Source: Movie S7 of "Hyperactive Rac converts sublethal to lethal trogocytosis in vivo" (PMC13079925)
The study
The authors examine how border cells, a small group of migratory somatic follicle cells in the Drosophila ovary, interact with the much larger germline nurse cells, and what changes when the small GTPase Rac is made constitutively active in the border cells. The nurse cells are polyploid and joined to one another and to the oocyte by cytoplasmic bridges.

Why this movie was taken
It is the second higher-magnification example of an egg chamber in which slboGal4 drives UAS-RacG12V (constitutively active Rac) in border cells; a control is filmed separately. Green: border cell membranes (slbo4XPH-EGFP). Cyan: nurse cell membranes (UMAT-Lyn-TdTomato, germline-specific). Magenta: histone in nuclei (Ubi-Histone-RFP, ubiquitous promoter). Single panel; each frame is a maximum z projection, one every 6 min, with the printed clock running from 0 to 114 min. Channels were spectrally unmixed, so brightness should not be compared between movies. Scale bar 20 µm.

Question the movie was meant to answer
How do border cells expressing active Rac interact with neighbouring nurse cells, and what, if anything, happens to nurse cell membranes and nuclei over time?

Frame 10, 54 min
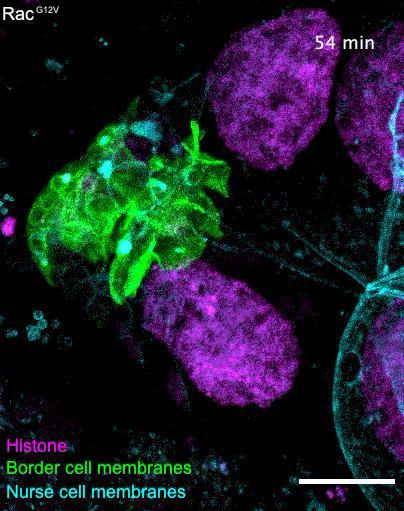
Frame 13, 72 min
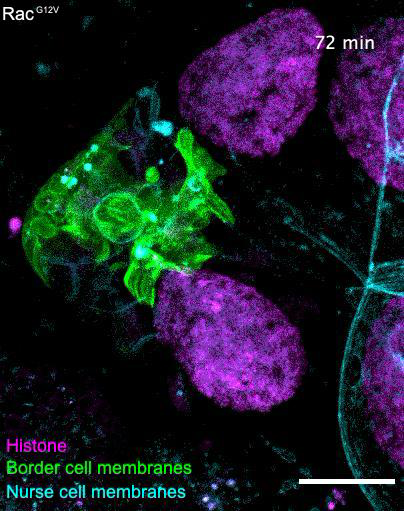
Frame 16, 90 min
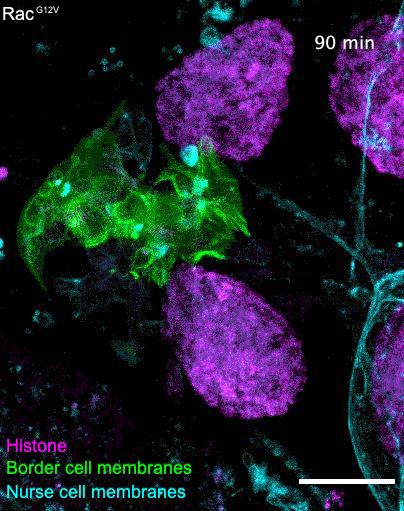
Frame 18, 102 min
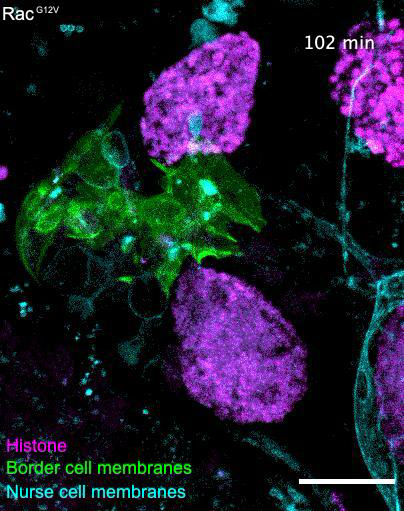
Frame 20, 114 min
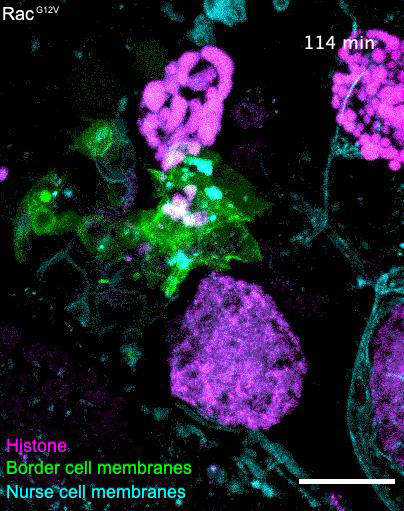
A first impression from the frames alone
Chromatin leaves close to where the border cell sheet first overlapped the nucleus. Frames: the sheet's tip reaches this end of the nucleus at 78 min and overlaps it at 84-90 min. A pale zone of combined signal sits there at 96-102 min, and the end flattens. At 108 min histone strands run from this end into the sheet, and at 114 min separate compact histone bodies lie in the border cell area. The third nucleus condenses without visible strands. Inference: sustained contact may weaken the envelope locally, so that chromatin is drawn out when the nucleus fails. This would be live removal of pieces of a neighbour's nucleus. Passive spilling at the flattened end is the main alternative, and projection cannot prove enclosure.

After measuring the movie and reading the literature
Dying nucleus sheds chromatin toward its attackers
In one fly egg chamber, one nurse cell nucleus touching active-Rac border cells sent out strands of chromatin toward them as it collapsed and left a detached clump (about 12% of its histone signal) over those cells, but whether the clump was pulled out or swallowed was not tested.

One event, in one nucleus, in one of five active-Rac movies. The tests that would show removal by border cells, namely enclosure in single planes and pulling, cannot be run on this projection.

The event itself is real. In the histone plane the upper nurse cell nucleus is smooth-edged at 96 min, bears a small bump at 102, sends strands from its lower left corner at 108, and at 114 leaves a separate knot of compact bodies within the outline of the border cell sheet. The knot holds about 12% of the nucleus's projected histone signal. Strands join the two before separation, so the knot came from the nurse nucleus.

Several measurements narrow the first reading. The sheet first met this nucleus at 30-36 min, not 78. The strands leave at 122-130°, beside the main overlap at 102 min (73-114°), and about a quarter of strand-region pixels at 108 min lie off the green. The lower nucleus met the sheet in 16 of 20 frames, against 9 of 20 for the upper, and neither condensed nor leaked. The right nucleus, with no contact in view, brightened as early or earlier. Contact was therefore not sufficient for collapse within the movie, and collapse did not clearly start there.

What remains is narrow: of two condensing nuclei, the one against the sheet shed chromatin on that side and the other beaded without strands. One against one cannot exclude chance. I saw no sheet retraction with the fragment and no green ring at 108 min; the greener reading at 114 is a saturation effect.

None of four other active-Rac movies shows comparable strands, though only Movie S4 has a condensed nucleus against the cluster, at low magnification. Uncontacted nuclei there also split into separate balls, so detached bodies alone are ordinary. Control Movie S5 shows overlap without loss.

The paper's Fig. 3E includes the end state unmarked, and its text reports pinched nuclei, barrier loss and fragmentation. Strands and nuclear pieces over border cells are not mentioned in what I read. Follicle cells are known to consume dying germline, so the addition is modest.

I favour mainly passive herniation toward the sheet (about 45%), with active removal at 25% and chance direction at 23%. The authors' own z stacks at 108 and 114 min would settle whether the bodies lie inside border cells; faster imaging or ablation would be needed for pulling.

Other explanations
(a) Active removal by border cells, about 25%. For: exit beside the sheet and a green finger, inward strands, compact cluster, larger membrane bites known for RacG12V. Against: no green ring at 108 min (body 109 including about 33 crosstalk, 1-3 px edge 89, ring 103); no visible retraction of sheet with fragment (by eye); 0 of 4 repeats; longer-contacted nucleus lost nothing. At 114 min the body reads greener than the ring (150 versus 112), but saturation creates false green in nuclei in that frame, so this is not evidence.
(b) Ordinary apoptotic fragmentation that happened to face the sheet, about 23%. For: n = 1, and S4 nuclei split without contact. Against: no strands noticed in other nuclei.
(c) Cluster is a border cell's own nucleus, about 4%. Against: absent at 102 min, joined by strands at 108.
(d) Bleed-through, saturation or repeated frames, about 3%. Against: clean red plane; successive frames all differ, mean difference 16-22.
Separate question, location: inside border cells or merely above or below them. Undecidable here, since channels are projected separately.

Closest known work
Nearest opened: PMC13079925 (source): same movie, nuclei pinched then condensed and fragmented. Left as new: strands leaving one nucleus on the sheet side and the place where the piece ends up.
PMC5712531 (opened, review, passages): follicle cells engulf starved apoptotic germline until none is left, alongside nurse nuclear condensation and fragmentation. Same: somatic uptake of dying germline. Differs: no RacG12V and, in the passages read, no live chromatin strand at a contact.
PMC4922577 and PMC6613820 (search openings only, not opened): processing of engulfed germline; stretch cell killing of nurse cells.
PMC13143007 and PMC12707272 could not be opened. Searches found no match for chromatin removed by a phagocyte.

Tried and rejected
Green additivity as a test of enclosure: uninformative, since channels are projected separately and histone saturates at 114 min. Green or cyan shell round the fragment at 108 min: none found, but fine membrane is not resolved. Contact duration as cause: fails on the lower nucleus. Contacted nucleus condensing first: not supported. Exit at the centre of contact: not supported. Early outline areas include faint neighbouring nuclei and were not used. Strand absence in other movies was judged by eye, with no automated count.

